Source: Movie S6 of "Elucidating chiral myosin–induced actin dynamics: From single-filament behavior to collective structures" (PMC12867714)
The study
The authors use in vitro motility assays, with no cells, in which purified motor domains of Chara corallina myosin XI (CcXI MD) are fixed to a coverslip and propel actin filaments in the presence of ATP. They examine how single filaments move and how filaments behave when crowded.

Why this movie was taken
It tests one way of loading crowded actin, the "Molloy condition". A solution of 24 µM unlabelled actin filaments together with ATP is perfused directly into the chamber, so excess filaments remain in solution. Bright objects are fluorescently labelled actin filaments, a small fraction of the total; most filaments present are unlabelled and invisible. The exact dye is not stated for this movie. It is a single greyscale panel following a title card, showing four fields of view from the same chamber. Observation covered about 1,600 s after perfusion; playback is 20× speed. A recorder clock is printed at upper right; its zero point is not stated. Scale bar 10 µm.

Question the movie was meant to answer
How are the filaments oriented and how do they move over time under this loading condition, and is this similar at different places on the coverslip?

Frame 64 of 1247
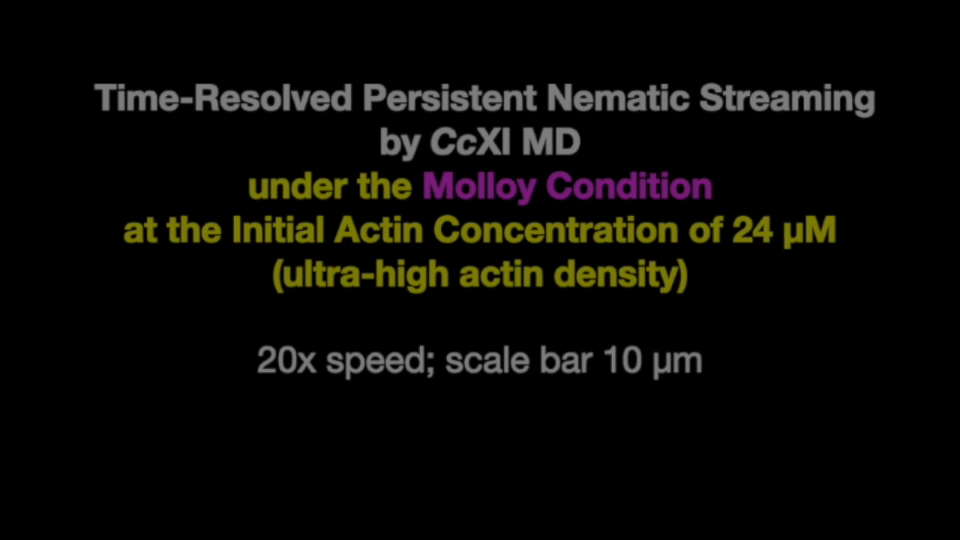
The system is a stripped-down version of the machinery behind cytoplasmic streaming in *Chara*, with only motors, actin and ATP. In the living alga, myosin XI hauls organelles along fixed, polarity-matched actin cables, and it is among the fastest myosins known. Here the geometry is inverted: the CcXI motor domains are anchored to glass, and each ATP-driven stroke pushes a filament along. Because plant myosin XIs move toward the barbed end, a filament should slide with its pointed end leading, so its direction of travel reveals its polarity.

The experiment asks what happens when filaments are too crowded to move independently. With 24 µM actin perfused in along with ATP, filaments on the motors must share the surface with neighbours while the excess remains in solution, probably hindering turning and crossing. They could align along a common axis yet travel both ways (nematic order), sort into one direction (polar order), or stay disordered. The sparse labelled filaments act as tracers for the unseen majority.

No filaments are visible yet; this is the title card. "Persistent nematic streaming" is the authors' conclusion, so alignment, two-way traffic, persistence and agreement between the four fields still have to be judged from the movie.

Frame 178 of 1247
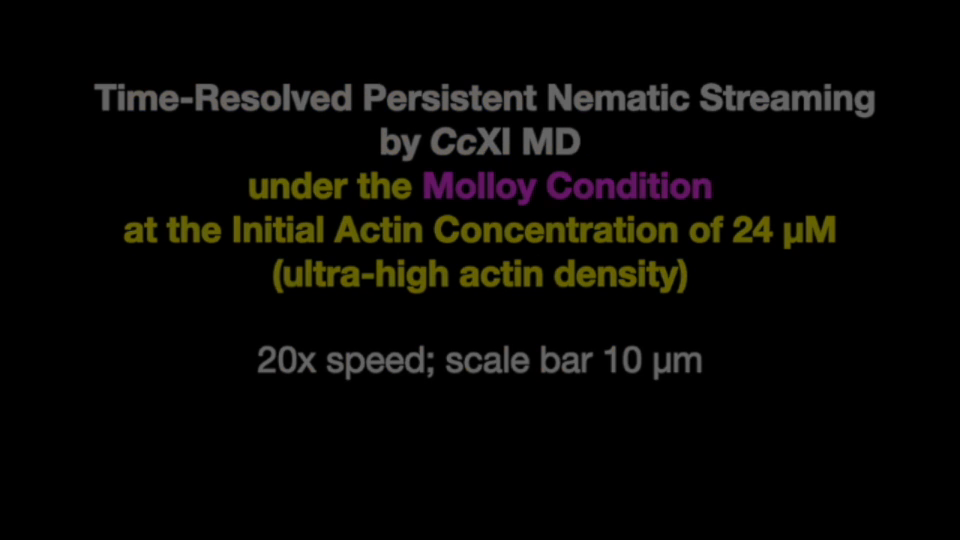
The actin–myosin system has not come into view: the title card is still up and now fading, so this interval says nothing about filament orientation or movement, and the brightness change is only an editing fade.

The card's wording, "initial" actin concentration, is worth noting. The 24 µM describes what was perfused in, not how many filaments the CcXI motor domains hold at the glass. Filaments in solution can probably keep landing on free motors, and bound ones may detach, so surface crowding could change during the recording. Because ATP enters with the actin, captured filaments can be propelled as soon as they bind, and any alignment could begin developing before the first recorded frame. If the filaments are already ordered when they appear, the movie will not show how that order arose.

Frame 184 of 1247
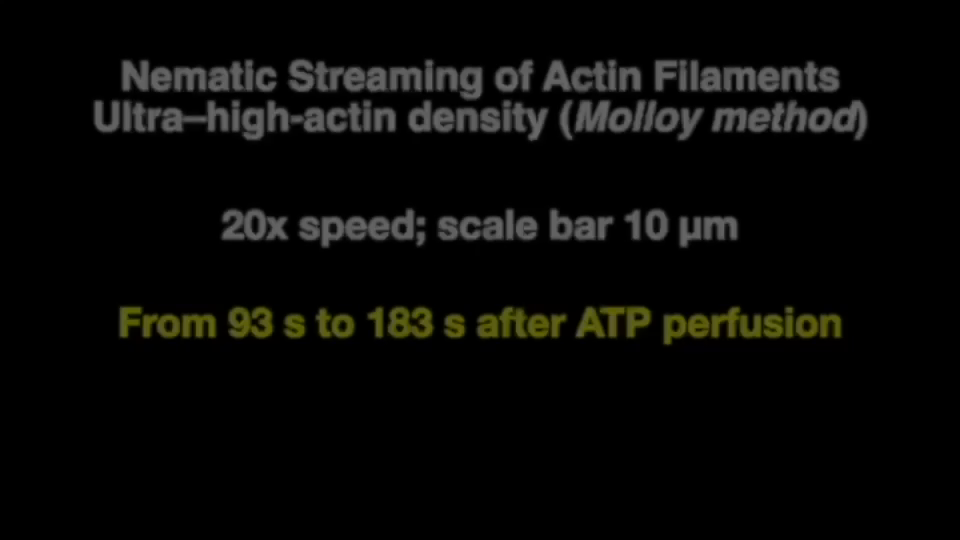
The actin–myosin system is still out of view, but a new card dates the first recording to 93–183 s after ATP perfusion. That supports the earlier caution: the CcXI motor domains have had about a minute and a half to propel filaments before we see any. Full-length Chara myosin XI moves actin at tens of micrometres per second, but the motor domain alone lacks the long lever arm, and the CcXI motor domain drives sparse actin at about 4.7 µm/s in another study (PMC8872768). Even at that slower pace, a filament that stayed bound could cover about 0.4 mm in 93 s, probably meeting many neighbours. Alignment present at the start would therefore show that order can arise within this time, not how it arose; landing, collisions and flow during perfusion could all contribute.

If the other fields come from later windows, as the roughly 1,600 s of observation suggests, differences between them could reflect either place or elapsed time. Agreement would be more informative, suggesting order that is both widespread and lasting.

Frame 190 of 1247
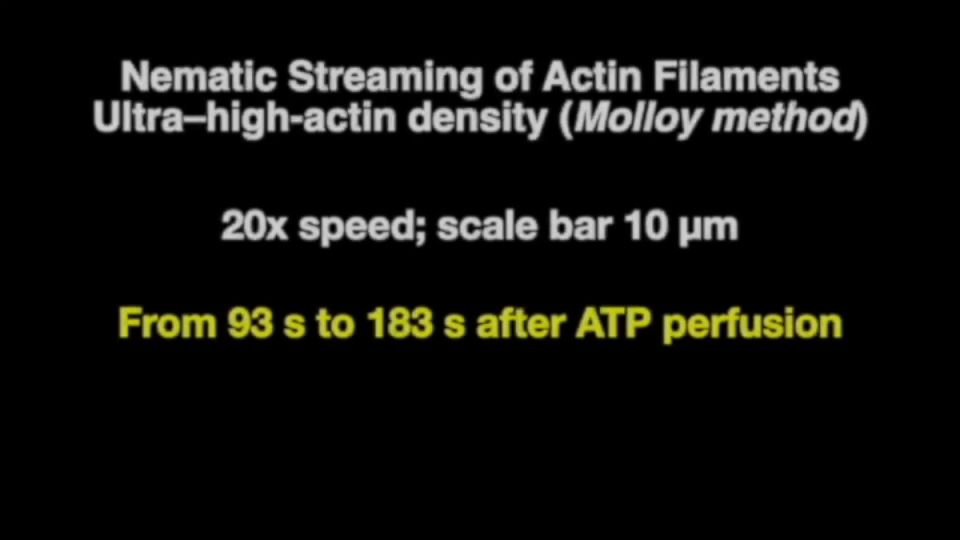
The actin–myosin system is still hidden: the card has only brightened to full legibility, so nothing new can be said about how the CcXI motor domains are moving or ordering actin.

The card's 20× speed does affect how filament polarity can be read later. The 90 s window will play in about 4.5 s, and if playback is near 30 frames per second, each frame spans roughly 0.7 s. A filament driven at 4.7 µm/s, the speed of sparse actin on this motor domain in other work, would then advance about 3 µm per frame, comparable to the length of a short filament. Filament orientation should be readable from single frames, and direction of travel, hence polarity, should be readable wherever a filament can be matched from one frame to the next. Two-way traffic, which separates nematic from polar order, therefore needs filaments followed through several successive frames; widely spaced views would not show it.

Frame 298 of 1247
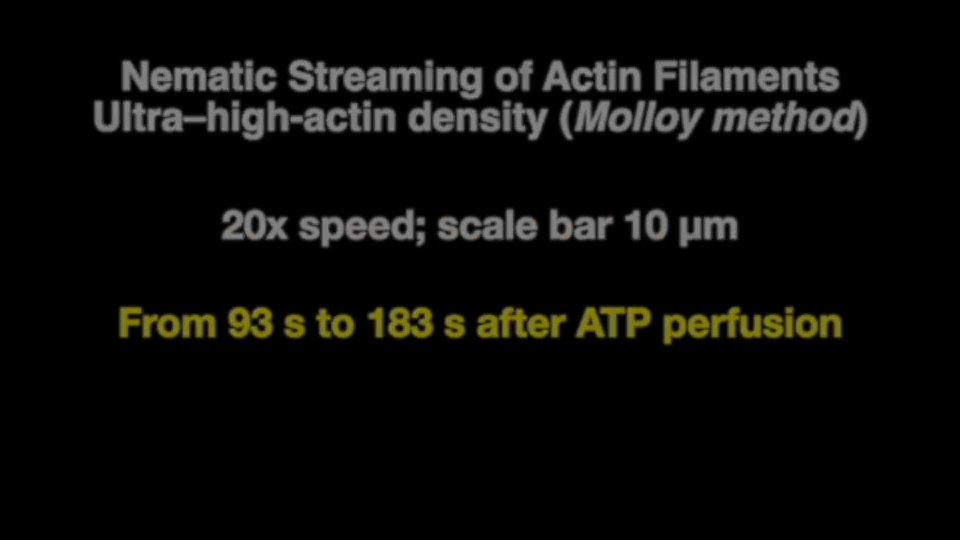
The actin–myosin system stays out of view: the card holds and then begins to fade, so filament orientation and motion remain unknown.

The phrase "ultra-high-actin density" can be put in physical terms. At about 370 subunits per micrometre, 24 µM polymerised actin is roughly 39 µm of filament in every cubic micrometre of solution, or about 1 mg/ml. In other work, actin solutions near this concentration form entangled meshes with gaps of a few tenths of a micrometre. A filament driven by the CcXI motor domains could therefore be hemmed in by filaments above the surface as well as beside it. Sufficiently long filaments can also align passively at concentrations of a few mg/ml, and perfusion can shear them into line, so alignment alone would not prove that the motors created it. Sustained sliding along the shared axis in both directions would be stronger evidence of motor-driven nematic streaming.

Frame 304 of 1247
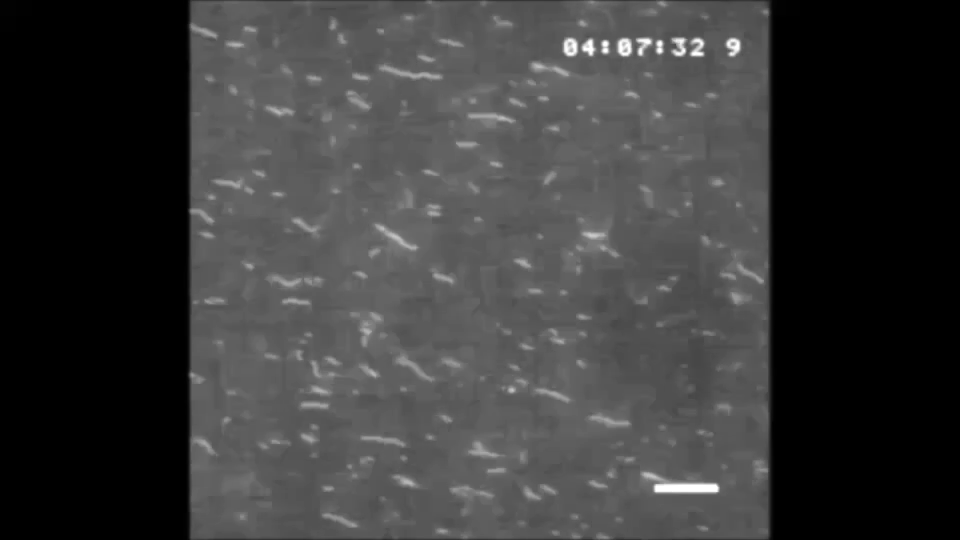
By the time the first field appears, the actin already shares an axis. Most labelled filaments, about 1–5 µm long with a few near 10 µm, lie within a few tens of degrees of one direction, and this holds across about 90 µm, many filament lengths. Because the tracers are scattered among unlabelled filaments, the invisible majority is probably aligned too. The order is imperfect: a few short filaments stand steeply across the axis, and several longer ones are bent. Actin is fairly stiff over these lengths, so the bends probably reflect uneven pushing by the CcXI motor domains or contact with neighbours, though thermal bending may contribute. Fainter, blurred filaments may be loosely held or just above the surface.

A single view cannot show sliding or polarity, since a filament looks the same whichever way it points. The alignment therefore fits nematic or polar order, and could come from motor-driven collisions, perfusion flow or passive crowding.

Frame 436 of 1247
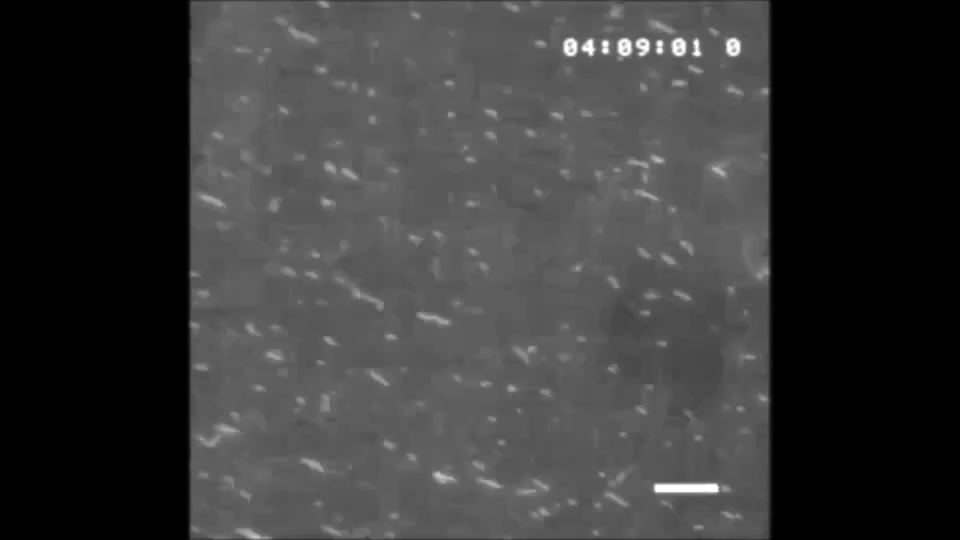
The CcXI motor domains are driving the aligned actin both ways along one axis: this is nematic streaming. Individual filaments can be followed from one 2 s image to the next, gliding at about 1.4 µm/s, with roughly 40% going one way and 60% the other. The two groups intermingle and move at the same speed, and a few bright specks stay put, so neither bulk flow nor stage drift explains the motion. Because an actin filament slides with its pointed end leading, the crowd shares an axis but contains both polarities. Views 15 s apart look different mainly because a steady filament has moved about 20 µm. This is well below the 4.7 µm/s reported for sparse actin on the same motor domain (PMC8872768); crowding may slow it.

Some filaments also arrive from solution. At about 100 s a long, blurred filament is caught near one end; its captured part comes into focus and runs along the axis, and over roughly 8 s it draws the trailing hook in behind it, leaving a straight filament of about 12 µm. New arrivals can thus be pulled into the existing order. The axis turns by only about 3° in 88 s.

Filaments longer than about 8 µm become rarer by the end. Breakage by unevenly pulling motors is plausible, since it occurs in other gliding assays (PMC7948409), but departures, bleaching or chance sampling could also contribute.

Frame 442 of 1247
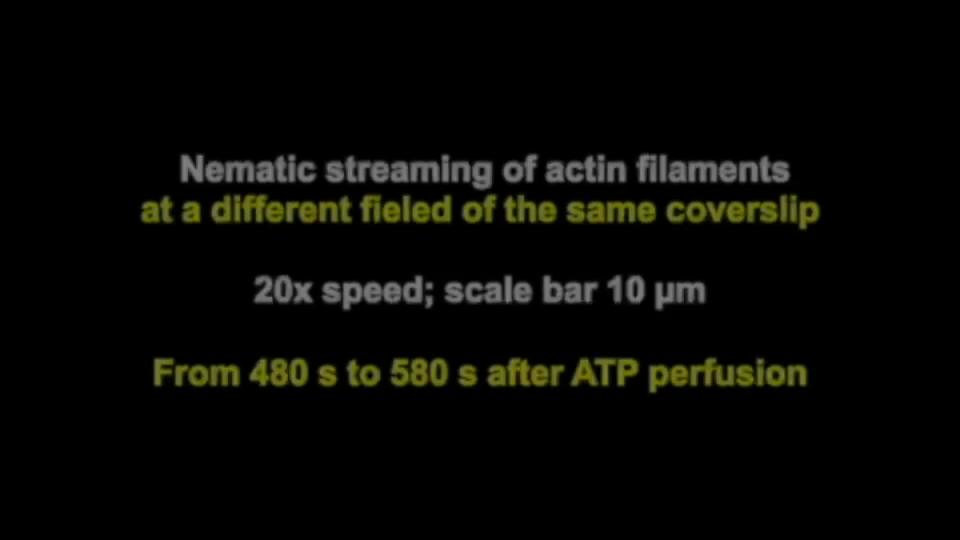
The actin–myosin system is out of view between recordings, so filament behaviour cannot be followed here. The new card places the next view at another part of the same coverslip, 480–580 s after ATP perfusion, about 300 s after the first recording ended. This confirms the earlier concern that place and time change together.

The gap still makes a useful test. Perfusion flow should have largely died away by then, and if the CcXI motor domains keep sliding actin at the 1.4 µm/s seen in the first field, a bound filament could travel about 0.4 mm in the interval, several times the width of the view. Alignment that persists would therefore probably need active upkeep or steady crowding. A matching axis would suggest very long-range order or a shared cue such as the original flow direction, whereas a different axis would favour locally chosen domains. The balance of travel matters too: continued two-way traffic would mean polarity sorting has not set in. Shorter filaments would fit continued fragmentation, though exchange with solution could mask it.

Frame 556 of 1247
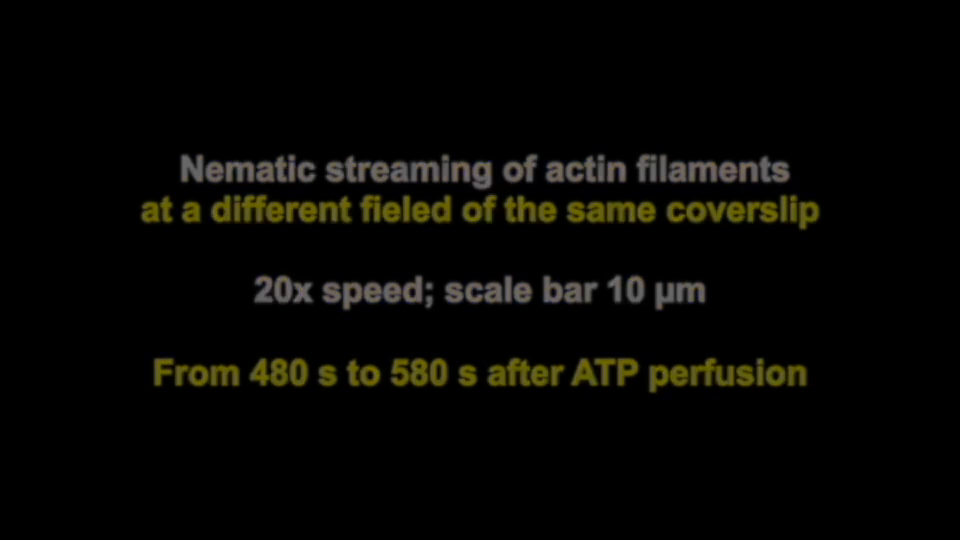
The actin–myosin system stays out of view while the card holds and then fades, so there is no new evidence about filament order or sliding.

The later window will also test whether the motors are still fuelled. In other work, Chara myosin XI splits ATP at hundreds of molecules per second per head when actin is plentiful, and here nearly every surface motor probably has actin within reach. By 480 s, ATP could be falling and ADP accumulating near the glass, unless the supply is large or regenerated; the background does not say which. ADP competes with ATP for the motor's nucleotide site, so either change would slow the CcXI motor domains. Continued fast exchange of labelled filaments would argue against serious depletion. Aligned but nearly still filaments would mean that crowding or binding to stalled motors can hold the order without active streaming.

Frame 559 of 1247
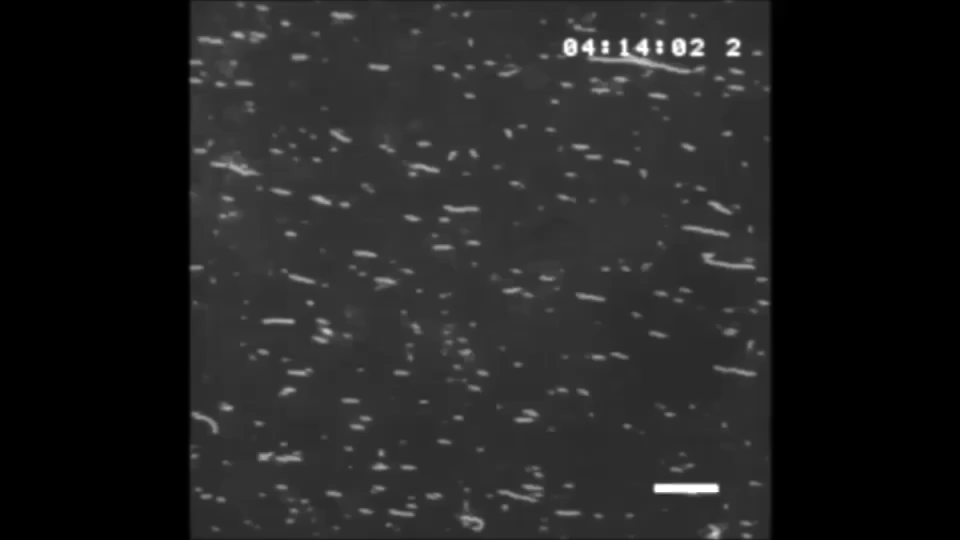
At about 480 s, in a different part of the coverslip, the actin is again aligned: most labelled filaments lie close to one gently tilted axis across about 90 µm. Ordered actin is therefore not confined to the first field or its early window. Many tracers are only 1–4 µm long yet share this axis, so the unlabelled crowd around them probably confines their direction. Their lengths are much like those when the first field opened, and several exceed 8 µm, so this view gives no sign of progressive fragmentation. One line of about 18 µm may be a single filament or several overlapping.

A few filaments break ranks. One near the right edge is hooked at one end while its body lies along the axis, and others are curved or looped. In the first field such a hook was the trailing part of a filament being drawn down from solution, so this may be another arrival; a blocked or stuck tip, or overlapping filaments, could look the same. Sliding, its direction and whether ATP still suffices cannot be judged from this first view.

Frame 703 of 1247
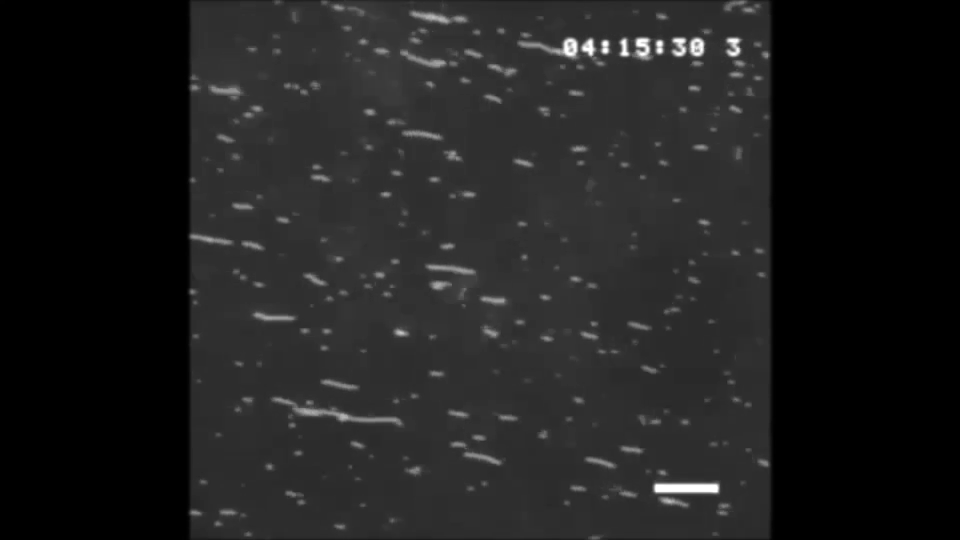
The motors are still fuelled, and the actin streams both ways along the same gently tilted axis for the whole 96 s. Filaments glide at about 1.5 µm/s, close to half in each direction, although the balance shifts from about 64% one way at the start to about 44% by the end. Opposing filaments are intermingled and move at equal speeds, so the traffic is nematic and there is no net drift. Views 16 s apart look different because filaments have moved roughly 25 µm, and some can be followed across most of the field. One short, steeply angled object left of centre stays fixed throughout, probably a filament stuck to the glass or debris.

Hooks turn up but do not build up: the hooked filament seen at the start straightens along the axis within about 2–4 s as it comes fully onto the motors. Arriving filaments can therefore join the streams without spoiling the order.

Filaments of 10 µm or more are still present late, so the loss of long filaments in the first field has not continued here. A chain of about 20 µm near the end is at least two filaments lying together. Longer filaments move a little more slowly than short ones, perhaps because more neighbours or weakly moving motors hold them back.

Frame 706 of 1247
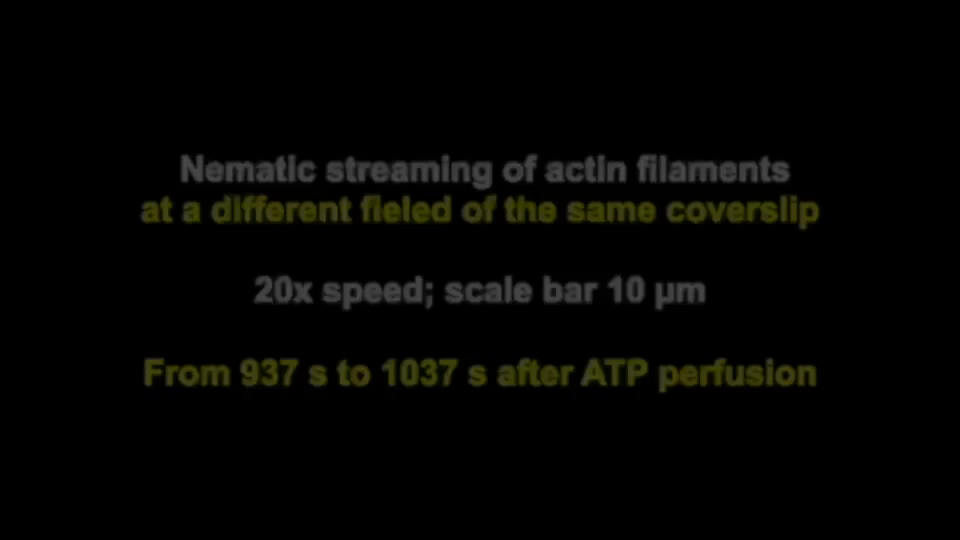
The actin–myosin system is out of view again. The new card places the next recording in another field at 937–1,037 s, about 357 s after the last one ended, so it will test whether the order and exchange of filaments last beyond 15 minutes.

Two slow processes could matter over that time. Actin filaments can join end to end in solution, and at this concentration annealing could offset breakage by the CcXI motor domains. If labelled and unlabelled filaments join, a short tracer could be one segment of a longer, mostly invisible filament, so my earlier readings of tracer length as filament length are less secure.

The motors may also age: in other gliding assays, inactive heads hold filaments, and illumination damages motors and breaks actin. A field not previously illuminated should have less light damage, so more stuck or buckled filaments there would point more towards motor ageing or ATP loss.

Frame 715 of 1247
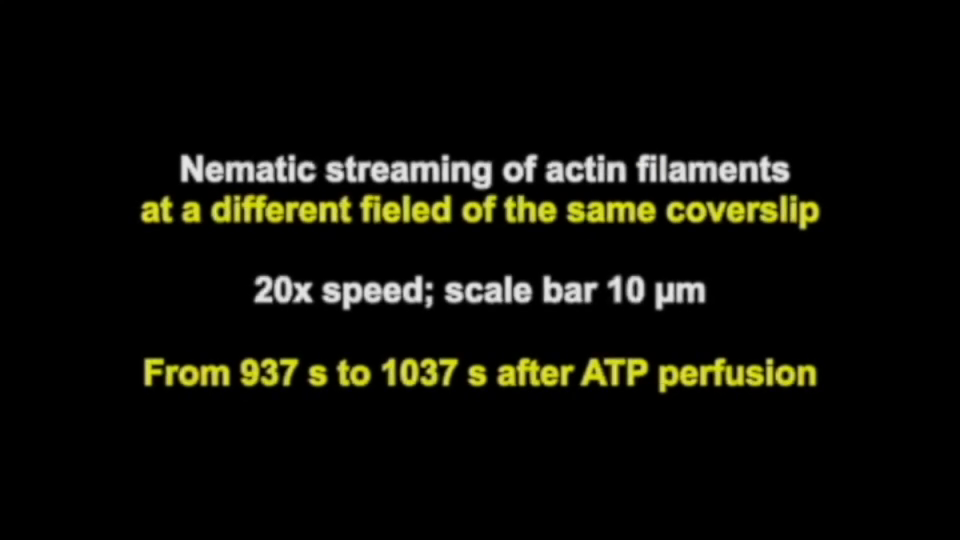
The actin–myosin system is still hidden: the card has only brightened, so filament order and sliding cannot be judged for this later window.

Exchange with the solution could affect which kind of order lasts. Both earlier fields carried two-way traffic, and filaments were seen being drawn onto the surface and straightened along the axis. A filament landing from solution can probably point either way, and the CcXI motor domains would then drive it in the direction set by its polarity. Continual landing could therefore keep both polarities mixed, favouring two-way nematic traffic over polar sorting. In living *Chara*, by contrast, actin cables are fixed with matched polarity, so streaming along each cable runs one way. Here the third field tests the idea: if landing keeps the polarities mixed, traffic should still run both ways after 937 s, whereas a strong imbalance would suggest that sorting is winning.

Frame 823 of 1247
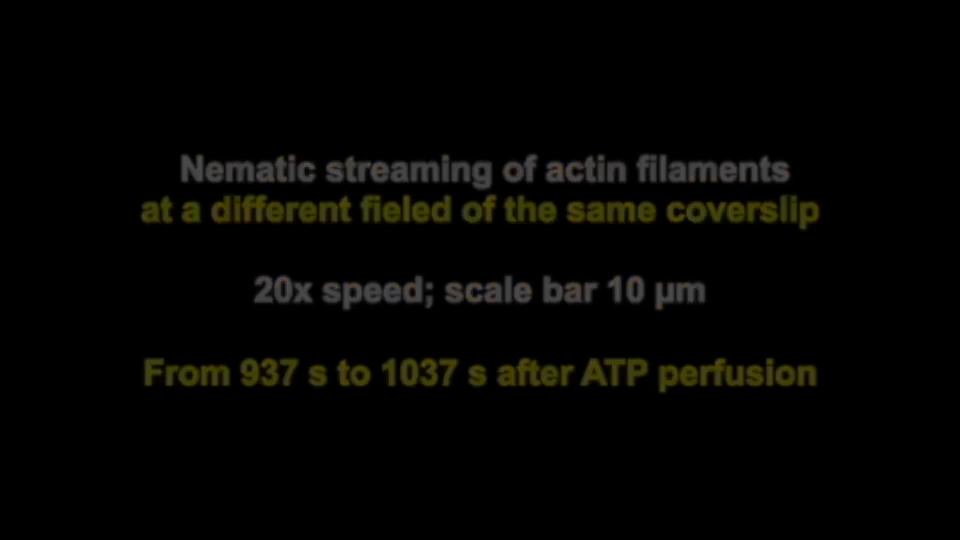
The actin–myosin system stays out of view while the card holds and then fades, so there is no new evidence on filament order or sliding.

How the motors hold actin bears on what to expect after 937 s. *Chara* myosins differ in this respect: the fastest, from *C. braunii*, stay strongly bound for only 5–10% of each ATP cycle, but the estimate for *C. corallina* myosin XI is about 43% (PMC8872768). A filament touching even a few working CcXI motor domains should therefore usually be held by at least one, which would help it stay on the surface while it glides. A very short filament, or one near a sparse patch of motors, could still let go. Here the excess actin in solution could probably refill vacated sites, keeping the surface crowded despite such losses. If crowding maintains the alignment, the next field should still be ordered, even if its axis differs. Sparser, less aligned filaments would instead suggest that landing no longer keeps pace with loss, or that this part of the coverslip carries fewer working motors.

